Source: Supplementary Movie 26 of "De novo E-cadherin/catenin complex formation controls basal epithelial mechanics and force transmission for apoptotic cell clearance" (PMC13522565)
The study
The authors induce apoptosis in some cells of early zebrafish embryos by mosaic expression of the pro-apoptotic protein Bax, film the living embryos, and test what E-cadherin and its catenin partners do in interactions between the surface epithelium and apoptotic cells.

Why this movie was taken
It compares a control embryo (left) with an embryo injected at the 1-cell stage with a morpholino that lowers p120-catenin (right). The top row shows the surface epithelium and the bottom row the interior. Cyan is Lifeact-GFP (F-actin, in all cells); red is Lyn-tdTomato, a membrane marker co-expressed with Bax, so it marks the cells made to die and material from them. Confocal live imaging; for this type of experiment the paper gives z-stacks about 30 µm deep every 60 to 120 s. The printed clock (h:min:s) runs from 0 to about 2 h 7 min. Scale bar 50 µm.

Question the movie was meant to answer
What happens over time to the red apoptotic material in the epithelium and in the interior, and does it differ between the control and the p120-catenin morpholino embryo?

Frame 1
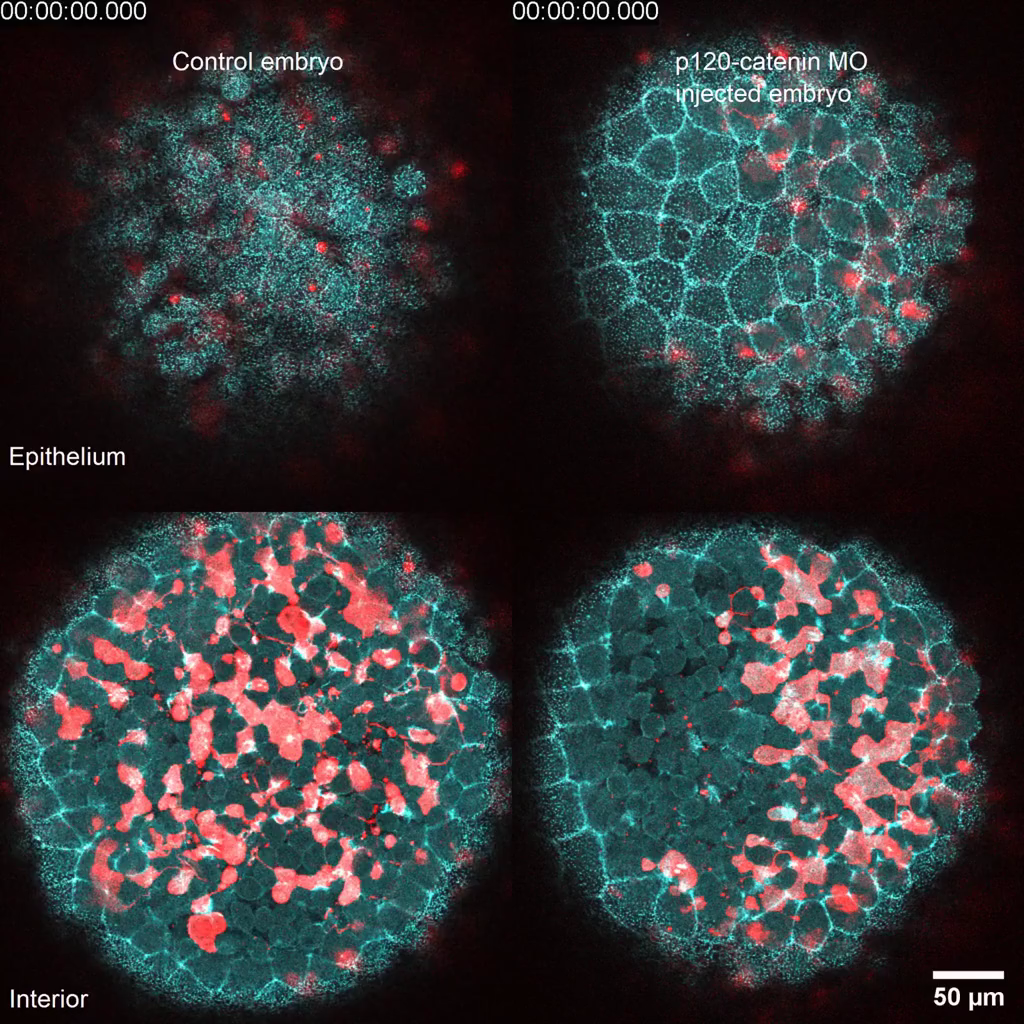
The early zebrafish embryo encloses loosely packed deep cells within a one-cell-thick surface epithelium, the enveloping layer, whose cells are sealed by cadherin junctions anchored to F-actin. Bax permeabilises mitochondria and triggers caspases, so expressing cells die and break into fragments. Professional phagocytes do not exist yet at this stage; in earlier zebrafish work, surface epithelial cells took up such fragments with actin-based phagocytic cups. p120-catenin normally holds E-cadherin at the membrane by limiting its endocytosis, so lowering it tests whether that adhesion machinery helps the epithelium handle dying cells.

At the start, both embryos carry a heavy load of Lyn-tdTomato material among unlabelled deep cells. It ranges from large, irregular masses joined by thin strands to small round bodies, suggesting that Bax cells are at different stages of death. F-actin is concentrated beside some of them, perhaps from contraction of the dying cells or from neighbours' protrusions. The load spreads through the control interior but fills mainly one half of the morphant, as mosaic inheritance would produce. The morphant epithelium still forms a continuous junctional network, so the knockdown has not dissolved the sheet. The control epithelium is cut through its punctate apical actin, so its few labelled spots cannot yet be compared fairly with the morphant's.

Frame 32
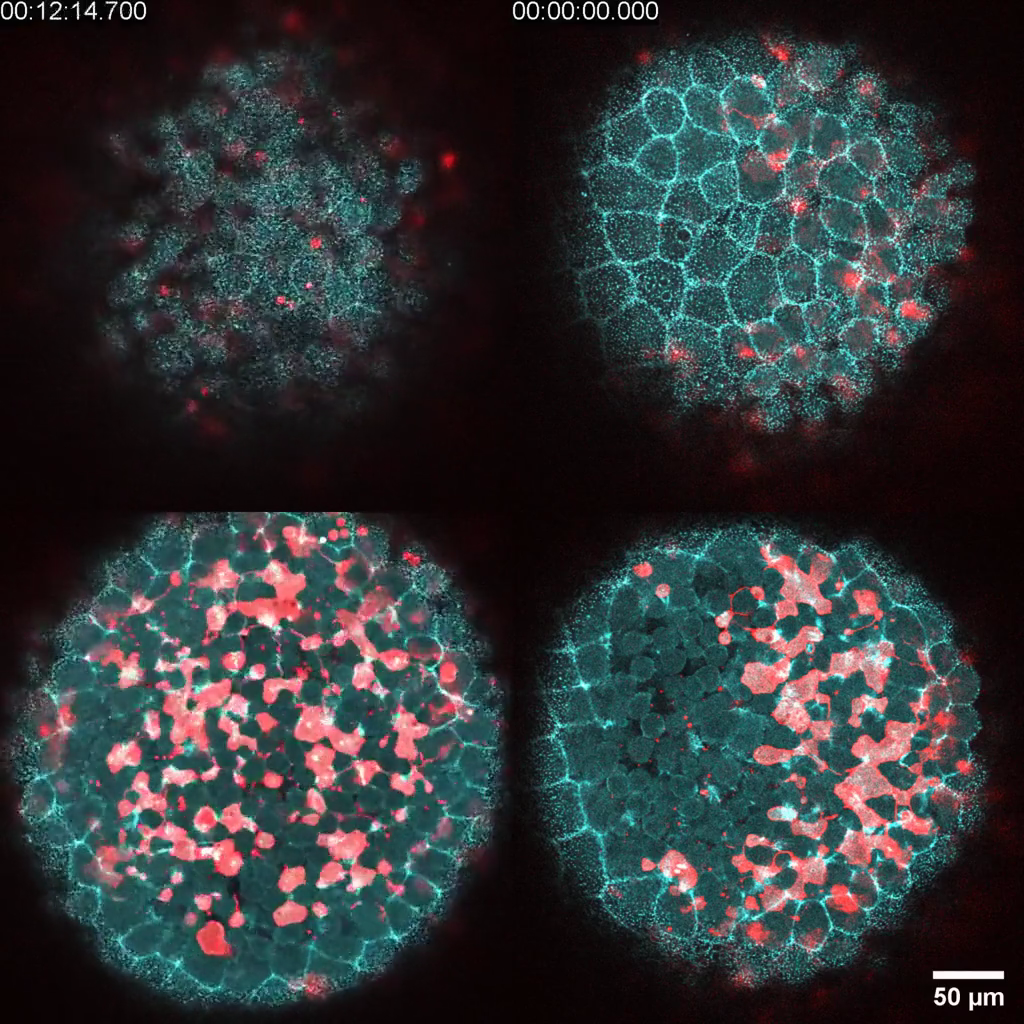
In the control, Bax-expressing cells probably continue to break up and contract over these 12 minutes. The broad, joined masses in the middle of the interior give way to smaller, more separate bodies, and a cluster of small round ones now lies near the embryo's edge. Caspase-driven actomyosin contraction and loss of cell contacts would produce this. However, deep cells also migrate and divide at this stage, and a slightly different depth would cut the masses differently, so some of the change may not be death.

F-actin remains concentrated beside many labelled bodies, and the load is still heavy, so the material has been redistributed rather than cleared. The surface epithelium shows only a few small labelled spots through its apical actin, with no clear phagocytic cup or build-up of debris. Uptake is therefore not yet demonstrated.

The morphant's clock is still at zero and its image is unchanged, so its stillness says nothing about p120-catenin.

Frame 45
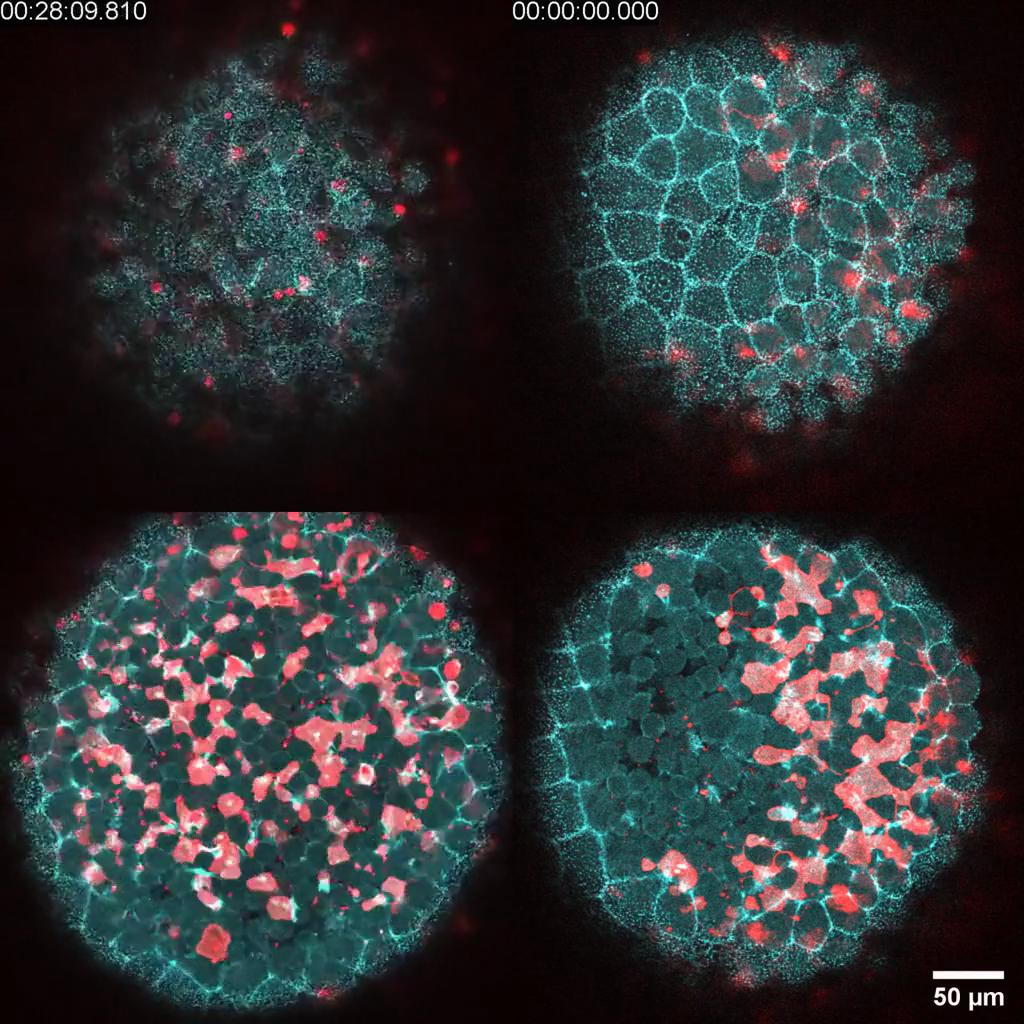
Dying cells in the control are still being reshaped and moved rather than cleared. Labelled masses in the interior join into a large sheet-like patch by about 21 minutes and then split into smaller pieces, so my earlier picture of steady break-up was too simple. Their concave outlines fit around unlabelled deep cells, suggesting soft, dying cells squeezed and dragged by moving neighbours, although shifts in depth could contribute.

Lifeact now marks more bright caps and patches against labelled bodies, some of them brief. These could be contracting cortex in the dying cells or protrusions from neighbours; one label in all cells cannot separate the two. Compact, round bodies persist beneath the epithelial margin, consistent with late-stage apoptotic fragments.

At the surface, a few debris spots look brighter and rounder, and one has F-actin beside it. This is compatible with early uptake, but no cup is seen closing around it. The morphant's clock remains at zero, so no comparison is possible yet.

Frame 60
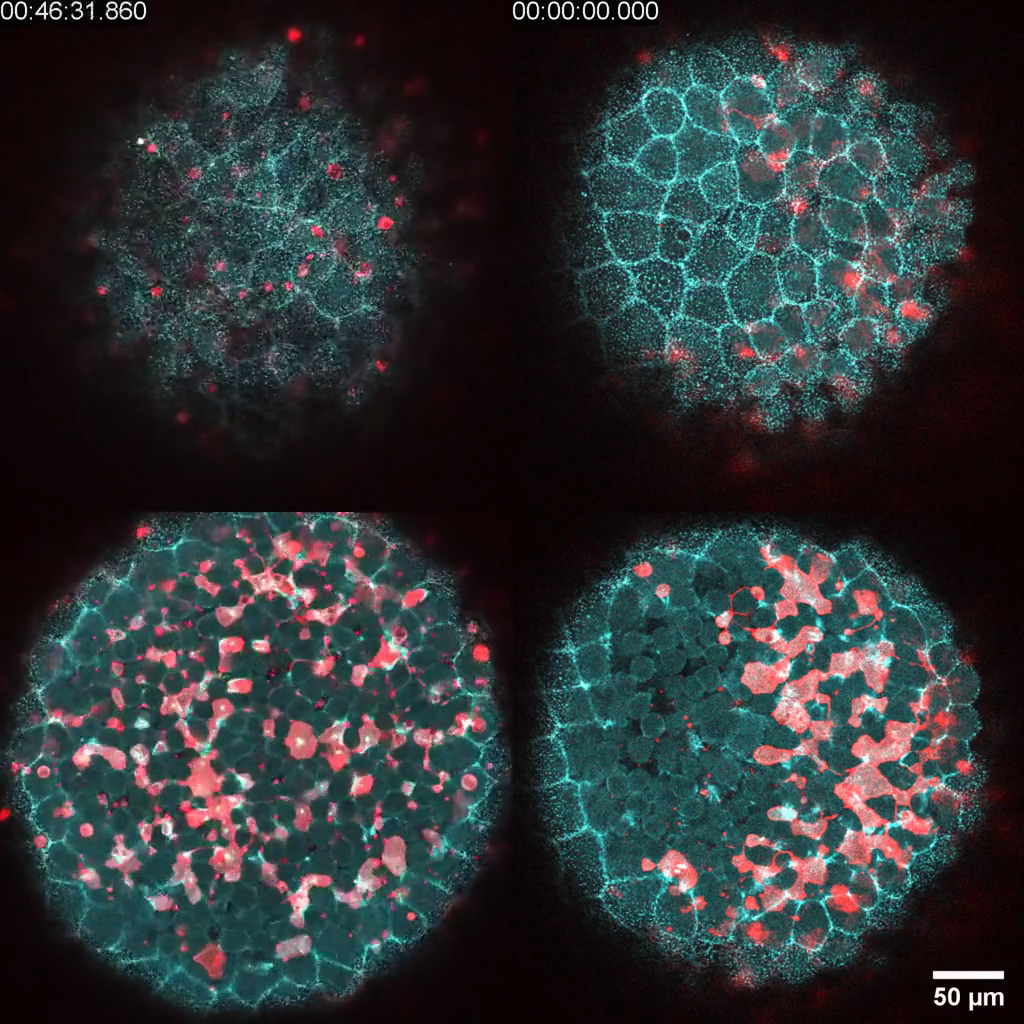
The control epithelium now carries more apoptotic material, the first sign that debris is gathering at the surface. Small, round Lyn-tdTomato bodies have increased over the 18 minutes and are scattered across many cells rather than collected in one place. Epithelial phagocytosis of fragments from below would produce this. However, faint junctions are now visible between these cells, so the section probably lies slightly deeper and may reveal debris that was already there. No cup is seen closing, so uptake remains likely but unproven.

In the interior, large dying masses shrink and separate, unevenly, as unlabelled deep cells occupy more of the space between them. Bright F-actin patches come and go beside them within minutes, as expected of contracting cortex or short-lived protrusions. Near the epithelial margin, several round bodies have a labelled rim and paler centre, fitting membrane-bound apoptotic bodies, either free or inside phagosomes.

The morphant's clock has still not started.

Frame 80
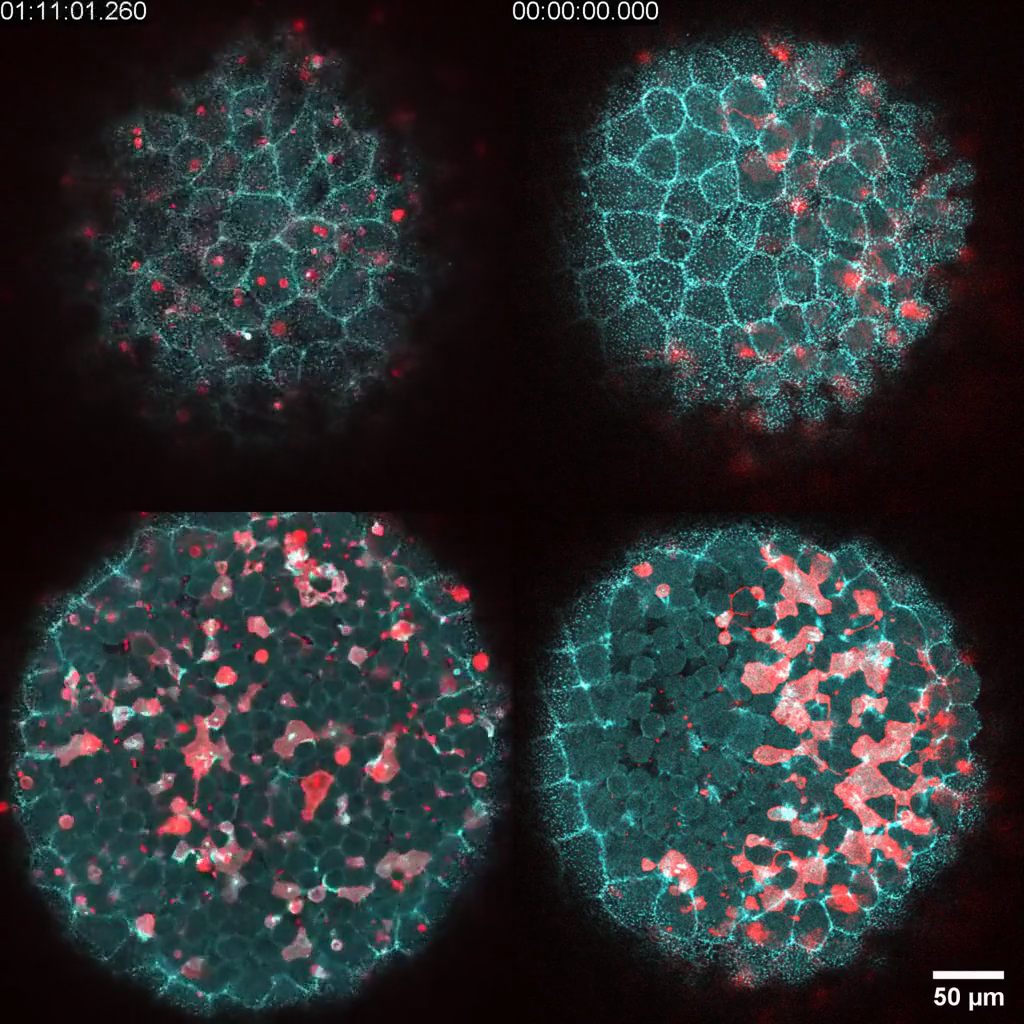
The control epithelium now holds apoptotic material within its own cell outlines, which strengthens the case for uptake. As junctional F-actin resolves into a near-continuous network, many round Lyn-tdTomato bodies lie inside individual cells rather than along their borders, sometimes two or more per cell. This fits fragments in phagosomes, but bodies pressed just beneath such thin cells would look similar, and no cup is seen closing. Compact bodies in the section rise from about 20 to about 30, nearly all in the first 12 minutes, and then level off. Because the section depth is still changing, newly arrived cargo and newly exposed cargo cannot be separated.

In the interior, the dying population thins over these 24 minutes, from about 39% to 30% of the section. Broad masses give way to more isolated bodies, and unlabelled deep cells pack the space between them. Fragmentation, export to the epithelium and movement out of the plane could all contribute. Some bodies turn strongly Lyn-tdTomato-positive with little Lifeact, perhaps dying cells whose cortex has broken down or whose cytoplasm has leaked, while others keep bright F-actin.

The morphant's clock remains at zero.

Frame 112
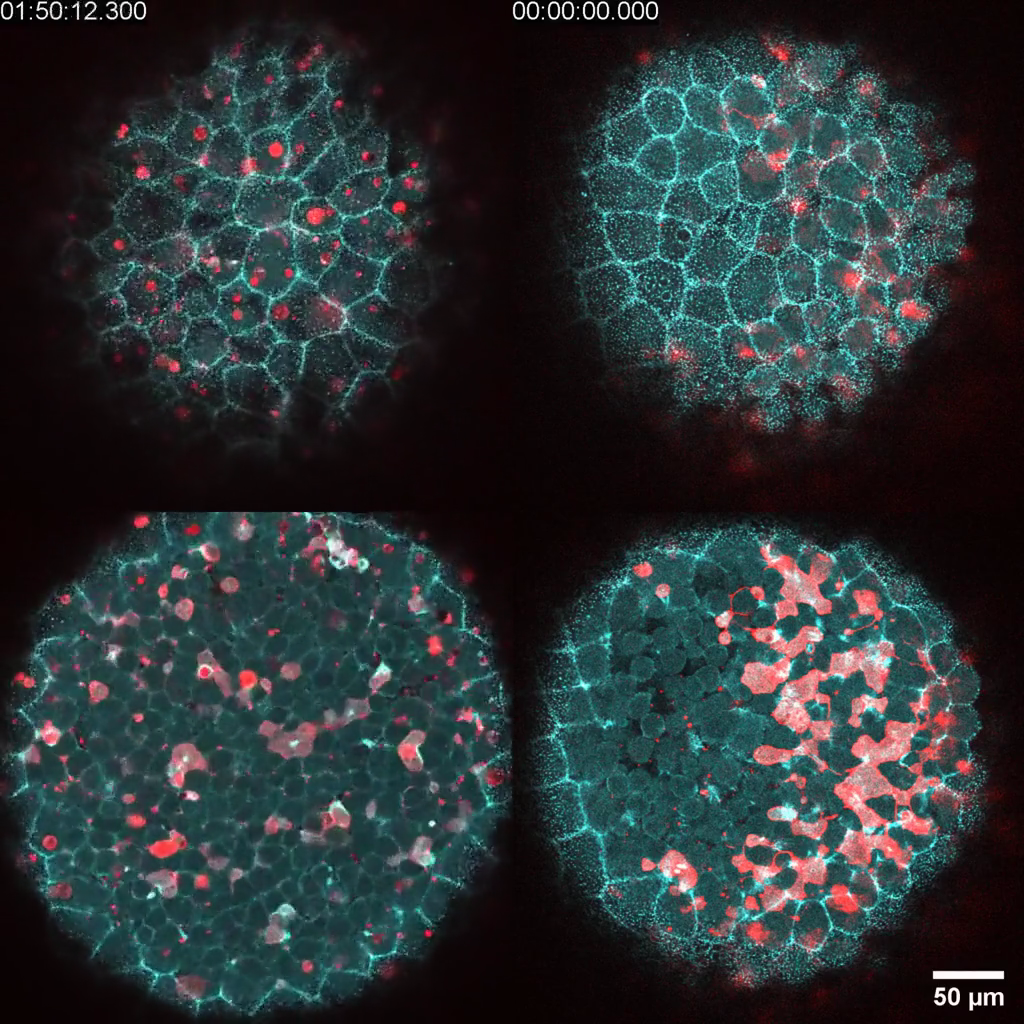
The control's deep tissue is losing its dying population steadily. Over these 39 minutes labelled material falls from about 30% to 19% of the interior section as most broad masses shrink, fade or disappear, and unlabelled deep cells, now smaller and tightly packed, close the gaps, probably through continued division and crowding. Loss is uneven: some large bodies persist throughout. One strongly Lyn-tdTomato-positive cell contracts, dims and ends up edged with F-actin, which weakens my suggestion that such cells have lost their cortex, though a neighbour could supply that actin.

Meanwhile the epithelium retains debris within an intact junctional network. A pair of round bodies appears to stay inside the same cell outline for much of the interval, as expected of cargo held in phagosomes. In another cell, a small lobed cluster gives way within about 10 minutes to one round body roughly 11 µm across with a smaller one beside it, and both stay. Fusion or swelling of phagosomes, or a larger fragment rising into the section from below, could explain this. Interior loss alongside epithelial retention fits transfer to the surface, but no body is followed across, and degradation or movement out of the plane could contribute.

The morphant's clock remains at zero.

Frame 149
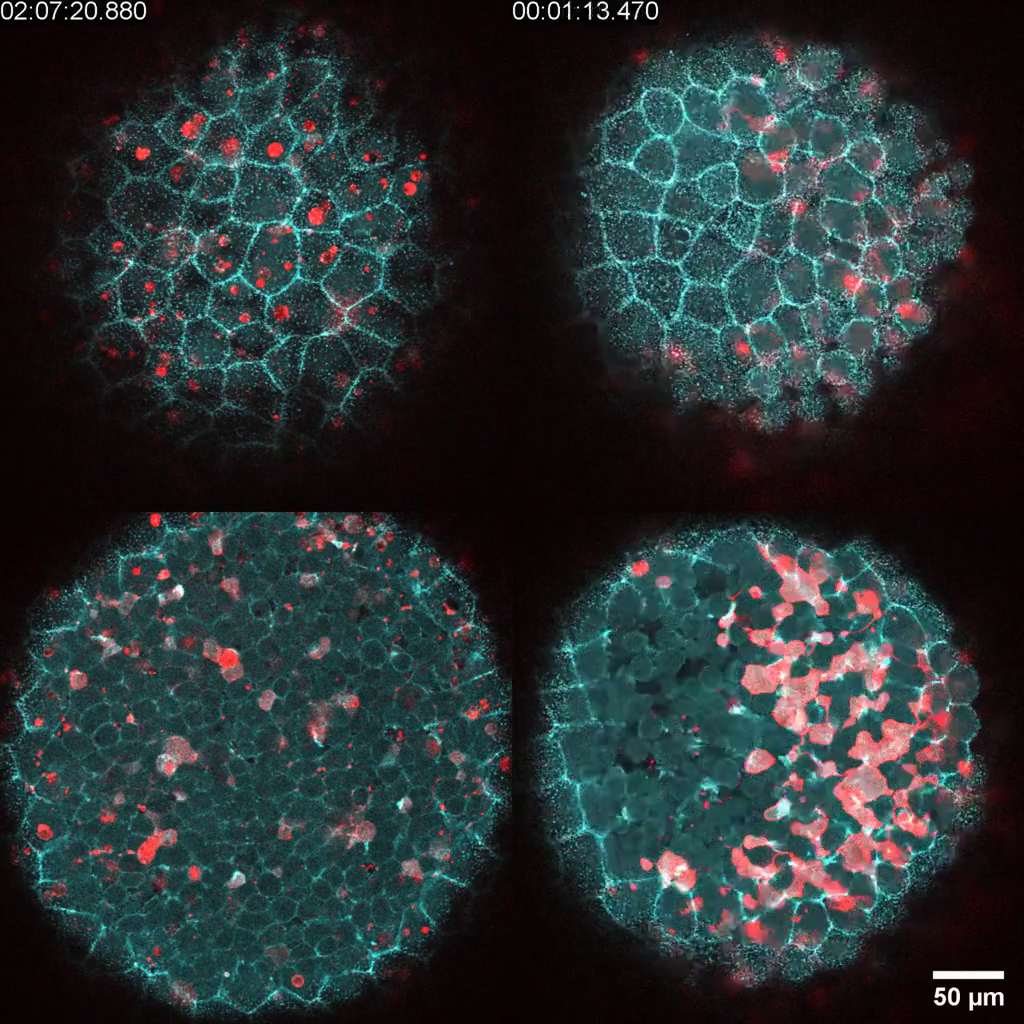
The control finishes with its deep dying population reduced but not gone, while its epithelium still holds debris. Over these last 17 minutes, the broad mass in the middle of the interior gains a bright F-actin edge and draws in within a few minutes to a compact body, leaving small lobes behind, consistent with actomyosin-driven contraction, though a neighbour could supply the actin. The compact body persists until the last minute and is then missing from the final image, so it has probably left the section rather than broken up. Many fine Lyn-tdTomato specks lie between deep cells at the end; they may be fragments, but the last image is sharper and grainier, so they may only be easier to see. Several large round bodies remain in the same epithelial cells, which supports stable internalised cargo over debris passing beneath, and shows that it is not quickly degraded.

The embryos play in sequence, so only now does the morphant begin. After 73 seconds, its interior load and continuous junctions are essentially unchanged, too soon to judge clearance. The control's final state is the benchmark, but the morphant starts with less labelled material overall (about a third of its interior section, against 44% in the control) packed more densely into one half, which will complicate the comparison.

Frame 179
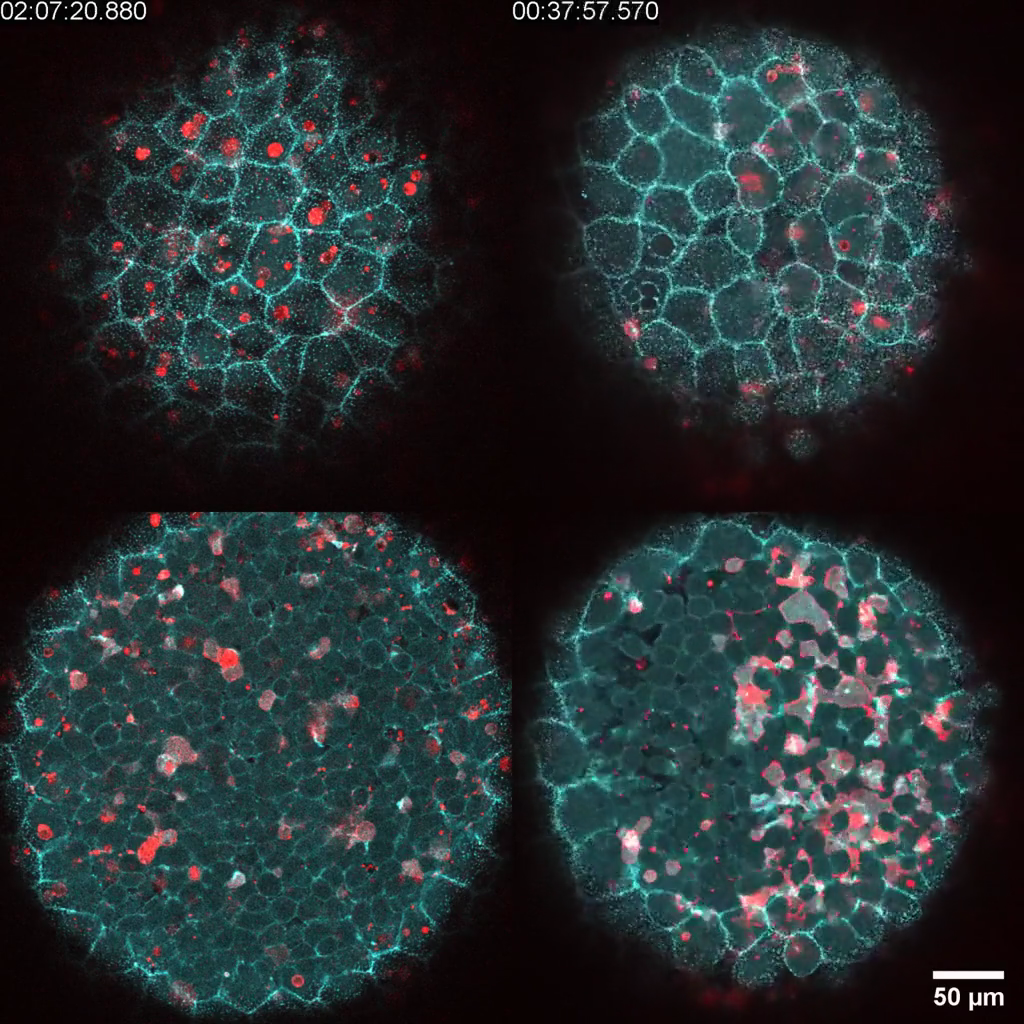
Death is advancing inside the morphant, so lowering p120-catenin has not stopped Bax cells from breaking up. Over 37 minutes their broad masses separate and pale, leaving sharper Lyn-tdTomato rims. Strongly labelled area falls to about a third of its start, but all labelled material, pale masses included, falls only from 33% to 28% of the interior. The dying cells are therefore mostly losing membrane label rather than being removed. Bright Lifeact patches come and go beside them. Unlabelled deep cells fill the gaps and look smaller, probably through division. The load still sits mostly in its original half. One dying mass with bright F-actin, already against the epithelial margin at the start, shifts along it without visibly being engulfed.

At the surface, the junctional network becomes clearer on the loaded side and a few round bodies now lie within cell outlines, suggesting that some uptake remains possible. They are sparse despite the heavy load beneath, but the control at this age also held few, so no defect is shown yet. Some epithelial cells bulge, perhaps from weakened adhesion. Away from the load, F-actin-edged, dark compartments without labelled cargo form in neighbouring epithelial cells: one widens from about 12 to 17 µm, while the cell beside it gains a cluster of smaller ones. They behave like growing vacuoles, probably macropinosomes.

